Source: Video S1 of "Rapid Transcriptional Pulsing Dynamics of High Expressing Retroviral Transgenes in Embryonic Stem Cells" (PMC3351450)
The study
The authors use the MS2 system to follow, in single living mouse embryonic stem (ES) cells, transcription of a retroviral transgene present as a single copy per genome, in two clonal lines with different integration sites.

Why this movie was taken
It is part of the live imaging of one line, Clone 3A10 (J1 mouse ES cells). The provirus uses the human EF1α promoter to express mRFP RNA carrying MS2 stem-loops (16 in this clone). Cells were transiently transfected with MS2-EGFP, a nuclear-targeted protein that binds the stem-loops: it gives a diffuse nuclear background, and nascent transcripts accumulating at a transcription site appear as a focal dot. Shown in greyscale, apparently the EGFP signal; mRFP is not evidently displayed. Single panel; each frame is a deconvolved extended-focus view of 64 z-planes (0.3 µm apart), 63× objective, spinning disc confocal. One frame every 2.5 min, 16 frames, clock from 0 to 37.5 min. Scale bar 8 µm. Cells can move and the fluorescence can bleach during imaging.

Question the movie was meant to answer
What does the EGFP signal at the transgene's transcription site do over time in individual cells?

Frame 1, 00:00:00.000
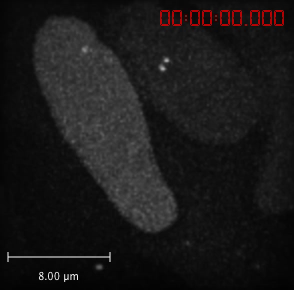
Each ES cell here carries a single provirus, whose human EF1α promoter recruits RNA polymerase II to make mRFP RNA. Every transcript folds into 16 MS2 stem-loops, which nuclear MS2-EGFP binds as they emerge. When several nascent RNAs are held at the gene together, their bound EGFP should rise above the freely diffusing pool as a dot. The dot therefore reports RNA present at the locus, set by initiation, elongation and release, rather than protein output. The movie asks whether that load stays steady or comes and goes within a cell.

Three nuclei took up different amounts of the transfected reporter. The elongated, reporter-rich nucleus has one weak focus near one end, only modestly above its unbound MS2-EGFP, so its locus is probably carrying a small transcript load. The dimmer neighbour has two sharp foci about 0.7 µm apart. With one transgene copy per genome, these could be replicated sister loci, both transcribing, though a released RNA cluster or a reporter aggregate is possible. The faintest nucleus shows no clear focus, but so little reporter could hide transcription. Isolated specks outside the nuclei cannot be transcription sites, a caution that not every dot is nascent RNA. One frame cannot separate steady transcription from a burst.

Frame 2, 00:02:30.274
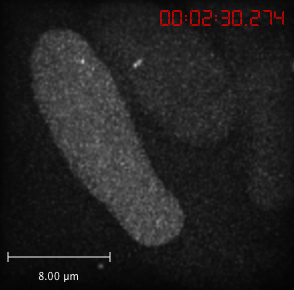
The neighbour's paired loci hold less RNA after 2.5 min. Their summed signal, judged against their own nucleus's unbound MS2-EGFP, falls by about 45%, although neither has emptied. Release may have outpaced initiation, but the pair also travelled about 2 µm, and movement during the z-stack could have smeared part of its signal.

The reporter-rich cell's locus keeps roughly the load it had at the start. Its focus is smaller but still stands clear of the grainier unbound MS2-EGFP, and its total signal changes no more than the noise allows. It keeps its place near the same end as the whole nucleus shifts by about 1 µm, as expected for RNA tethered to chromatin.

The neighbour's pair moved roughly with its nucleus, while the speck outside the nuclei hardly moved. That shared movement strengthens the case that the pair is nuclear, and its persistence fits replicated sister loci, though an aggregate is not excluded. The pair now lies closer together, about 0.4 µm apart, and turned, either from chromatin motion or from nuclear rotation that the projection flattens. Merging of the signals is not shown. The faintest nucleus still has no clear focus.

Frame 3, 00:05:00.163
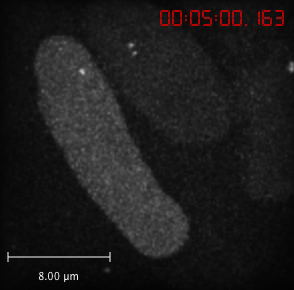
The locus in the reporter-rich nucleus has gained RNA. Its focus is larger, carrying about 70% more signal relative to its own nucleus than at 2.5 min, while the unbound MS2-EGFP around it is no brighter, and it has kept its place near the same end as the nucleus shifted. Bleaching cannot produce a gain, and the deep z-stack makes focal drift unlikely, so several new transcripts have probably accumulated. In human cells, polymerase II has been measured at about 3 to 4 kb per minute (PMC3019111), so a new round of initiation could do this between frames, as could slower release. One rise shows that the load varies, but does not prove bursting.

The neighbour's loci keep about the lower load they had at 2.5 min. The pair is again clearly resolved, about 0.7 µm apart, so the loci had not merged. It moved over 1 µm while the nucleus's far edge hardly did, suggesting rotation or deformation.

A bright spot at the field edge, barely in view before, now lies by the faintest nucleus. It could be that nucleus's transcription site, but with the outline cut off by the field edge it could also lie outside.

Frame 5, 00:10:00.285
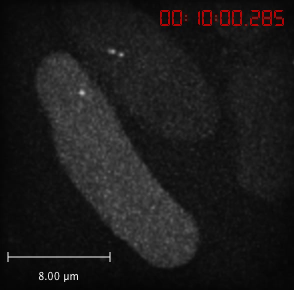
The reporter-rich cell's locus ends the interval with about the RNA load it had at 5 min, after a dip. At 7.5 min its focus was spread out and had lost roughly 40% of its signal relative to the nucleus, and by 10 min it is again compact and bright, while the unbound MS2-EGFP is no brighter. Transcripts may have been released and then replaced by new initiation. However, the neighbour's foci also weaken at 7.5 min and recover at 10 min, so movement or image quality shared by both cells could contribute, and one such dip does not establish on-off switching. The focus moved over 1 µm, broadly with its end of the nucleus.

In the neighbour, one focus was weaker than its partner at 7.5 min, and both are strong now. If these are sister loci, their loads may vary partly independently. The pair opens from about 0.7 to 1.0 µm at 7.5 min and returns to about 0.7 µm while reorienting, so the two chromatin sites move relative to each other, or the projection reveals more of their spacing.

The spot near the faintest nucleus has almost left the field while that nucleus moved the opposite way, which weakens any assignment to it.

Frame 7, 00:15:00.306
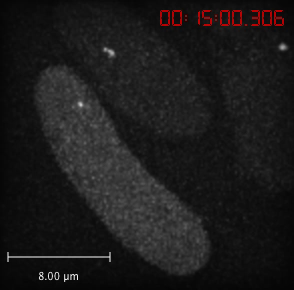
The neighbour's putative sister loci gain RNA, their summed signal rising by about 70% between 12.5 and 15 min relative to their own nucleus. Faster initiation or slower release could do this. The loci also draw closer, from about 0.7 to 0.5 µm, and a bridge of signal now joins them. The focus nearer the nuclear centre is larger and elongated, perhaps because it holds more RNA or its chromatin has stretched, although motion during the z-stack could also shape it.

The locus in the reporter-rich cell keeps a transcript load throughout this interval. Its focus weakens slightly at 12.5 min, then is compact and distinct at 15 min, a swing too small to call release and re-initiation. The locus travels about 1 µm with its end of the nucleus, so new initiation is probably roughly balancing release. The two cells weaken and strengthen in the same frames here, so a shared imaging change may add to both swings.

The bright spot by the faintest nucleus is back in view, having moved in broadly the same direction as that nucleus. This makes a nuclear locus possible, but the spot lies at the nucleus's dim margin and may belong to another cell. Because it had been nearly out of view, its return is not evidence of switching on.

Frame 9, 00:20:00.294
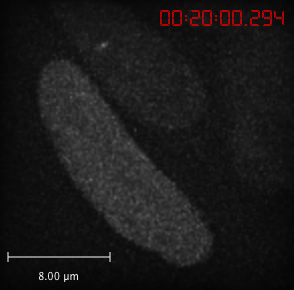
The locus in the reporter-rich cell has lost most or all of its detectable RNA load, the clearest drop so far. Its focus had about halved at 17.5 min, and by 20 min nothing stands out at that end of the nucleus beyond a faint streak no stronger than grain elsewhere, although the unbound MS2-EGFP is only slightly dimmer. Bleaching alone therefore explains this poorly. Initiation has probably paused or slowed while the last transcripts finished and left, which takes only minutes on a short gene. A small load could still be hidden in the grain.

In the neighbour, the putative sister loci appear as one compact bright focus at 17.5 min, either close together or overlapping along the line of sight, with about as much total signal as at 15 min. At 20 min the focus is elongated and holds roughly 40% less. RNA probably left here too, and such a drop makes a stable aggregate less likely. Yet the two cells fading together also suits a shared focus shift or motion smear, so these frames alone do not prove shutdown.

The spot by the faintest nucleus was at the field edge at 17.5 min and is now absent, so it may simply have left view.

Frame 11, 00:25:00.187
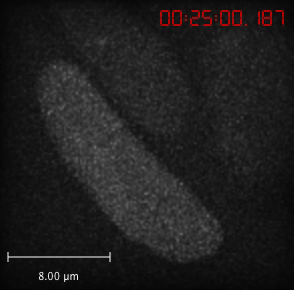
The locus in the reporter-rich cell stays without a detectable RNA load for at least 5 min, so its loss at 20 min was not a one-frame smear. At 22.5 min the neighbour's pair is sharply resolved, about 0.7 µm apart, while the reporter-rich nucleus still has no focus. That makes a shared focus shift a poor explanation, and initiation has probably paused or become too rare to keep several transcripts at the gene.

The neighbour's putative sister loci are low in the same interval. Although resolved at 22.5 min, they hold about a third less signal than at 20 min, and by 25 min a similar small amount is spread into one faint, diffuse patch at the same end of the nucleus. Both loci have probably released RNA faster than initiation replaced it, and motion may have blurred what remains. The two cells therefore decline together here, by chance, through a common influence on transcription, or partly through imaging. Diffuse signal rises in all nuclei and between them at 25 min, which suggests display rescaling, so each focus must be judged against its own nucleus. Bleaching and noise could hide a residual load, so low output is safer than complete shutdown.

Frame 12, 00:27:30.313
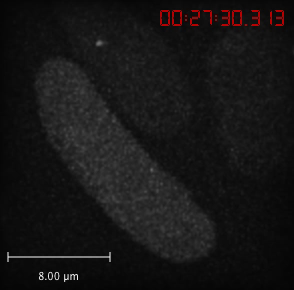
The neighbour's locus again carries a clear RNA load, about twice that at 25 min, so its low state lasted only around 5 min. A compact, bright focus now stands far above its own nucleus's unbound MS2-EGFP, about 0.2 µm from where the faint patch lay, which suggests the same chromatin site. Renewed initiation could refill the gene within 2.5 min. Part of the brightening could be recovery from a motion-blurred frame, but the gain in total signal is too large to be focusing alone. A weak extension on one side could be the second sister locus with less RNA, but two loci are not resolved.

The reporter-rich cell's original locus stays without a detectable load, now for at least 7.5 min. A tiny speck midway along its edge, away from the ends, is probably grain. Diffuse signal dims in all nuclei together, which fits display rescaling. With one cell's locus refilled and the other's still empty in the same image, their recoveries at least are not simultaneous, which suggests control at each locus rather than a shared imaging change. The faintest nucleus shows no focus.

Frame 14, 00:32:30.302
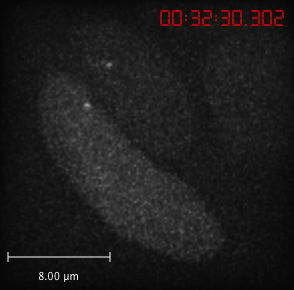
The reporter-rich cell's locus has regained a transcript load after at least 7.5 min without a detectable one. Refilling is already under way at 30 min, when a low-contrast streak holds over half the signal that the compact, bright focus holds at 32.5 min. Both lie about 3.5 µm from the same nuclear tip, which fits one chromatin site. Initiation has probably resumed, with several polymerases soon carrying RNA. A single-copy transgene makes the original locus the likely source, but its position could not be tracked while dark. Together with the earlier loss, this is the strongest evidence so far for bursts separated by low-output periods.

The neighbour's loci keep RNA throughout. Their signal is elongated at 30 min, perhaps two unresolved sister loci, then becomes one smaller focus with a weak companion about 0.5 µm away. Total signal falls by less than a fifth, too little to call release. Diffuse signal and grain rise everywhere at 32.5 min, again suggesting display rescaling, but the reporter-rich cell's gain far exceeds that and is not matched next door. The faintest nucleus shows no clear focus.

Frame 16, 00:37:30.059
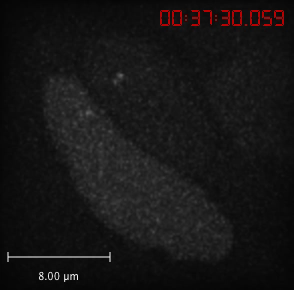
The reporter-rich cell's locus gives up part of its new RNA load but keeps the rest. Relative to its own nucleus, its signal falls by about a third between 32.5 and 35 min, as the focus becomes ragged, and then holds through 37.5 min, still near the same end and edge of the nucleus. The focus looks fainter in the last frame mainly because the whole nucleus dims. Release probably outpaced initiation briefly and the two then came closer to balance, so this is a partial decline rather than the end of a burst.

The neighbour's putative sister loci both carry clear loads at 35 min, resolved about 0.7 µm apart, with total signal up by about half. One cell rose while the other fell, which supports separate control at each locus. Both neighbour loci then lose about 40% by 37.5 min. All the nuclei dim and the foci look softer, so blur may contribute, but the reporter-rich cell's focus kept its relative signal over the same step.

Over the movie, transcript load fluctuates over minutes, with a low-output gap of at least 7.5 min in one cell and a shallower one of about 5 min in the other, overlapping in time. Two cells cannot establish regular burst timing or full independence. The faintest nucleus remains uninformative.

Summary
The EF1α promoter in each ES cell drives RNA polymerase II to make RNA whose MS2 loops bind MS2-EGFP. A focus therefore reports nascent RNA held at the gene, set by initiation, elongation and release.

In the reporter-rich cell, the locus carried a weak load at 0 and 2.5 min, gained RNA by 5 min, dipped at 7.5 min and was strong again at 10 and 15 min. Its load halved at 17.5 min and was at or below detection from 20 to 27.5 min. It was refilling at 30 min, peaked at 32.5 min, then lost about a third and held that level to 37.5 min.

The neighbour showed two foci, probably replicated sister loci. Their summed signal fell by almost half by 2.5 min, was high again at 15 and 17.5 min, and declined to about a third of that by 22.5 to 25 min. It doubled by 27.5 min, and both foci were clear at 35 min before dimming.

Pauses or slowing of initiation, while existing transcripts leave, would explain these changes. The faintest nucleus was uninformative, because a bright spot at the field edge could not be assigned to it.

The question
The EGFP signal at the transcription site fluctuates over minutes. The strongest evidence is the reporter-rich cell's loss at 20 min, its dark interval through 27.5 min, and its return from 30 to 32.5 min: bleaching cannot restore signal. The two cells are only partly out of step. Both declined from 17.5 to 25 min, and both weakened at 7.5 and 12.5 min, so a shared influence is possible. But the neighbour recovered first, at 27.5 min, and the cells moved in opposite directions at 35 min, which argues against a purely imaging cause.

The movie answers the question partly. It shows changing RNA load clearly, but only two cells are readable. Small loads may hide in the background, slower release could mimic more initiation, and swings of a third or less in single frames are close to measurement scatter. Complete shutdown, burst size, regular timing and full independence between cells remain unproven.

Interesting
1. The neighbour's paired foci, about 0.4 to 1.0 µm apart when resolved, suggest a replicated transgene with both copies transcribing, and their unequal loads at 7.5 min hint at partly independent control. In mouse ES cells, the two alleles of Oct4 and of Nanog fire independently before replication (PMC4801054). I am moderately confident of sister loci but less so of independence. DNA FISH with an S/G2 marker, then faster two-locus tracking, would test both.

2. The reporter-rich cell's focus reappears about 3.5 µm from the same nuclear tip, much as at the start, although the nucleus turned and changed shape. The locus probably keeps its nuclear neighbourhood through the silent period. I am fairly confident, but its position was unseen while dark. A transcription-independent DNA tag beside the provirus would test this.

3. That nucleus stays strikingly elongated, roughly 19 µm long in projection, while reorienting. Migration, crowding or early differentiation could explain this, and nuclear strain might affect transcription. This is speculative. Membrane and pluripotency markers, plus MS2 imaging on patterned substrates that set nuclear shape, would test it.

